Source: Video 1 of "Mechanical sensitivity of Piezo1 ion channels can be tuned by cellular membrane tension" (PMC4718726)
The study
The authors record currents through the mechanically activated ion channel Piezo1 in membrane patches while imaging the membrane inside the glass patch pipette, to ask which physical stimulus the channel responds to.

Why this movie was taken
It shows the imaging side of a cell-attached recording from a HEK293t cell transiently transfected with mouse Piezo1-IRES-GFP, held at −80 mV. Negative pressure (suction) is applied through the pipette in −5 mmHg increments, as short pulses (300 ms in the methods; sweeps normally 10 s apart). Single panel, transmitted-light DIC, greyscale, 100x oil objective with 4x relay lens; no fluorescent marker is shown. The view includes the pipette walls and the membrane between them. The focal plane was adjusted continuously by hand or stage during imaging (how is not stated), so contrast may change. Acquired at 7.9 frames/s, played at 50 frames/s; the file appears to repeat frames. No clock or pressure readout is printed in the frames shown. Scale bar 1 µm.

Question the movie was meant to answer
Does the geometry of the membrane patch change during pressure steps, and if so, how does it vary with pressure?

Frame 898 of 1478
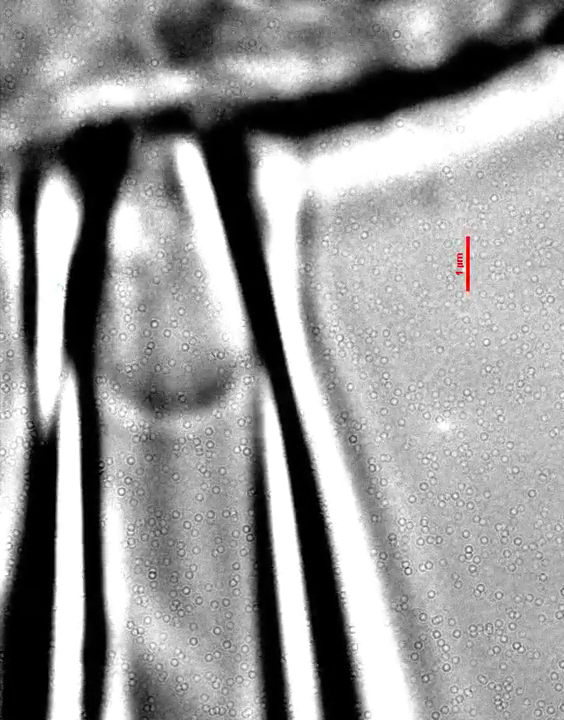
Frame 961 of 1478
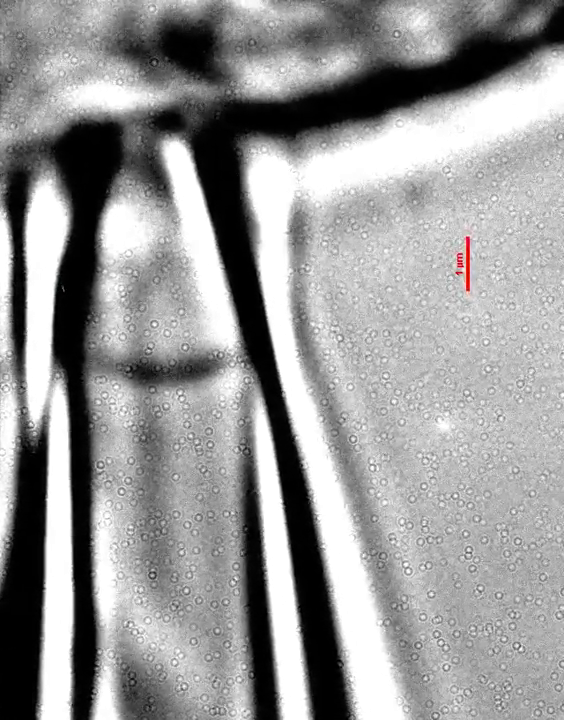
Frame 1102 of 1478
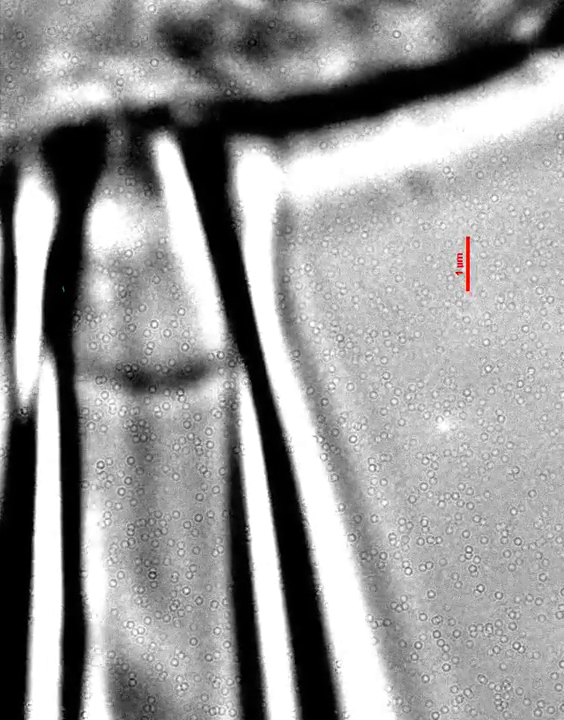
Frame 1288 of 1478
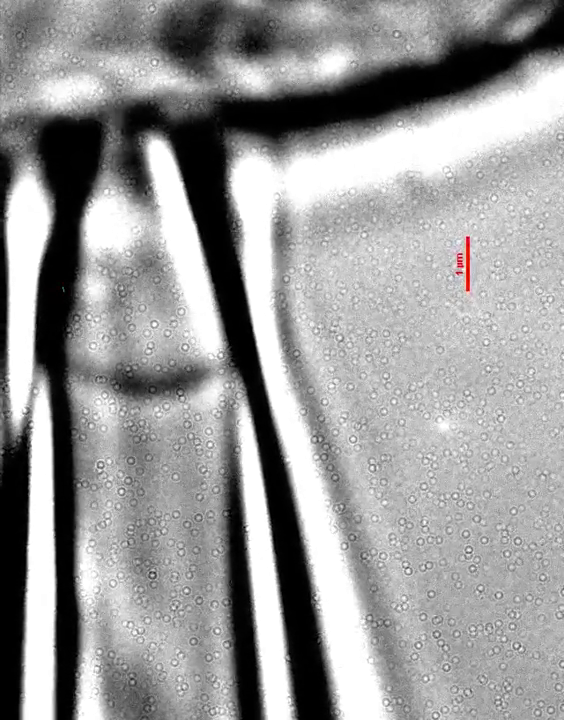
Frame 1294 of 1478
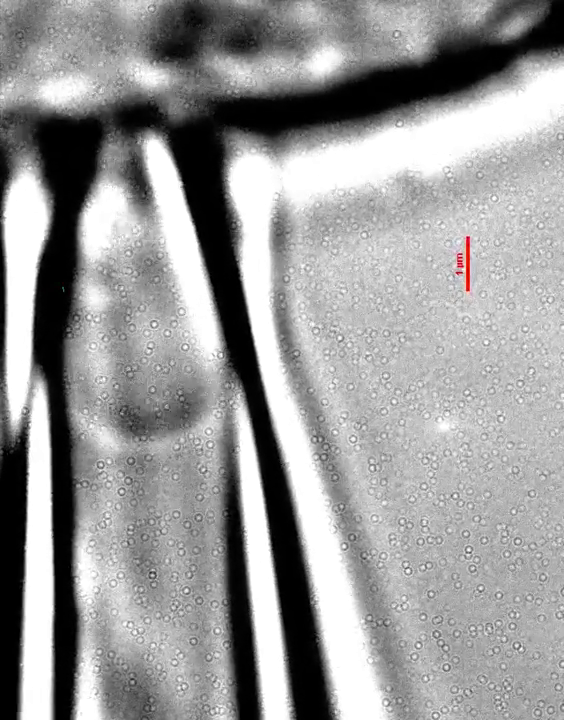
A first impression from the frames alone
Patch response switches from bending about a fixed rim to sliding up the pipette. Frames: through about frame 890 the membrane near the walls moves roughly half as far as the middle and the patch returns close to its starting depth. From frame 898 recoveries stop short. In the last three pulses (1294, 1372, 1453) the flanks move nearly as far as the middle, and the resting middle ends about 0.6 µm further up the pipette. Established: patch creep under pressure steps is known. Inference: rim adhesion yields once tension passes a threshold near the step at frame 898, much like friction giving way. Slip would cap or relax tension within a pulse, so a current decline there could reflect falling stimulus rather than only Piezo1 inactivation.

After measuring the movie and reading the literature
Strong suction makes membrane patch slide up pipette
In one cell, a membrane patch under repeated, growing suction mostly bulged about a nearly fixed edge for 15 of 18 visible pulses, and in the last two or three its estimated edge also moved up the glass and did not return within 10 seconds.

When suction is applied to a membrane patch, the membrane can bulge further while its edge stays stuck to the glass, or the whole patch can move up the pipette. The first reader proposed that this patch switches from the first to the second near frame 898.

Some tests could not be run. There is one movie of one cell, no pressure record, and only every third frame, so neither the cause nor slip within a pulse can be tested. My test for a sharp threshold came out mixed.

I aligned frames to the pipette, traced the dark membrane line, fitted a circle to it, and separately measured image shift in strips beside each wall. Eighteen pulses are visible. In 15 the patch mostly bends: over the first ten the fitted edge moved 0.8 ± 2.3 px at peak while the middle moved 6 to 27 px. Frame 898 is a clear case of bending, so it is not the start of sliding. Recoveries do fall short from then on, largely because the resting dome deepens. In two pulses, 17 and 18, the edge moved 15 and 21 px, and a second later its shift was 65-75% as large as that of the middle, against 20-24% before. Pulse 16 is ambiguous: two fits disagree. Across the last three pulses the middle rose 0.62 µm, the fitted edge 0.52 µm, and the outermost strips 27-29 px. Focus was comparatively quiet then, and edge shift did not track focus.

Against a sudden switch, raw motion beside the walls grows steadily with pulse number and is fitted better by a line than a step. The fitted edge favours a step at pulse 17; net advance favours a late bend, modestly. I therefore keep late advance of the patch as likely, and a yield point as only possible. Smooth creep that accelerates, or movement of the cell cortex without sliding of the seal, remains open.

The suggestion that slip explains current decay is not supported. Figure 1A, from this cell, shows current decaying within 300 ms at low suction, where the edge is nearly fixed if pulses follow the stated steps, and stops at -60 mmHg.

The authors name creep, chose short pulses to limit it, and call it slight; none of their five figures plots edge position. The nearest paper I opened calls such irreversible change well known. Two likely closer papers could not be opened. What remains is a measured case of a known nuisance in one cell.

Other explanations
1. Smooth, cumulative creep accelerating with load or time, no threshold (about 30-35%). For: raw edge motion is fitted best by a straight line; rim drifts about 15 px over pulses 1-15; load and time are confounded. Against: fitted post-pulse rim shift prefers a step at pulse 17; net advance is 27-29 px in the last 3 pulses. Equal repeated pulses would decide.

2. Advance of the cell cortex or cytoplasm, or loss of membrane-cortex attachment, without sliding of the seal (not excluded; about 15%). DIC shows a dense line, not the seal membrane. It fits the deepening resting dome from 898.

3. Refocusing (about 5% for the late pulses; likely for part of the shift at 343-421). For: continuous manual refocusing shifts the wall pattern by tens of px. Against: quiet focus proxy at 16-18, no correlation with rim shift, larger focus change at 1216 with smaller shift.

4. Bending only, with fit error (about 5%). For: extrapolation, blurred peaks, pulse 16 disagreement. Against: the two outermost strips, measured without any fit, advance 27-29 px and stay there.

5. Whole pipette or cell movement: unlikely as a cause of the steps; tip fiducials stay within 2.3 px at these peaks.

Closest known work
NEAREST OPENED: PMC8555984 (Piezo1 independent transducers, 2021; passages read): step protocols are "well known to induce irreversible changes in patch geometry owing to membrane creep", citing the source paper and Suchyna 2009. Same phenomenon and laboratory method. What is left as new is only the pulse-by-pulse separation of bending from rim shift in one cell, and its late growth.

PMC4718726 (source, read): creep named, not plotted.

PMC3758351 (myotube caveolae; passages read): creep stops capacitance returning to baseline after 2.5 s steps, while 500 ms steps usually recover; dome has a relatively rigid boundary at the glass. Same two behaviours, governed by step duration.

PMC11009253 (K2P tension imaging; passages read): run-up of basal activity likely from creep up the pipette wall.

PMC4812420 (finite-element patch; passages read): adhesion and modified Laplace tension; no slip onset in the passages.

PMC4735864 (Piezo1 in blebs; passages read): adhesion pre-tension.

NOT OPENABLE: PMC2718145 (Suchyna 2009) and PMC4226309 (Slavchov 2014, gigaseal creep under pressure, adhesion and voltage). By title the latter may already describe this behaviour.

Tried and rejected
Wall-pattern tracking as a depth marker: rejected, it swings by tens of px with focus; kept as a focus proxy. Tip fiducials drift slowly by 10-17 px in opposite directions, so slow absolute drift is uncertain by 0.2-0.3 µm and pulse-locked changes are used. Parabola fit: replaced by circle fit, both reported because they disagree at pulse 16. Pulse 18 left flank in a check (-25 px, ratio 0.08) is a tracking error; replaced by strip cross-correlation. A sharp threshold as a firm conclusion: withdrawn after a check gave mixed model comparisons. Slip within a pulse: not measurable, only every third frame is kept. The earlier draft called the post-pulse ratio a fraction retained; it is only the rim shift divided by the apex shift at 0.8-1.5 s.

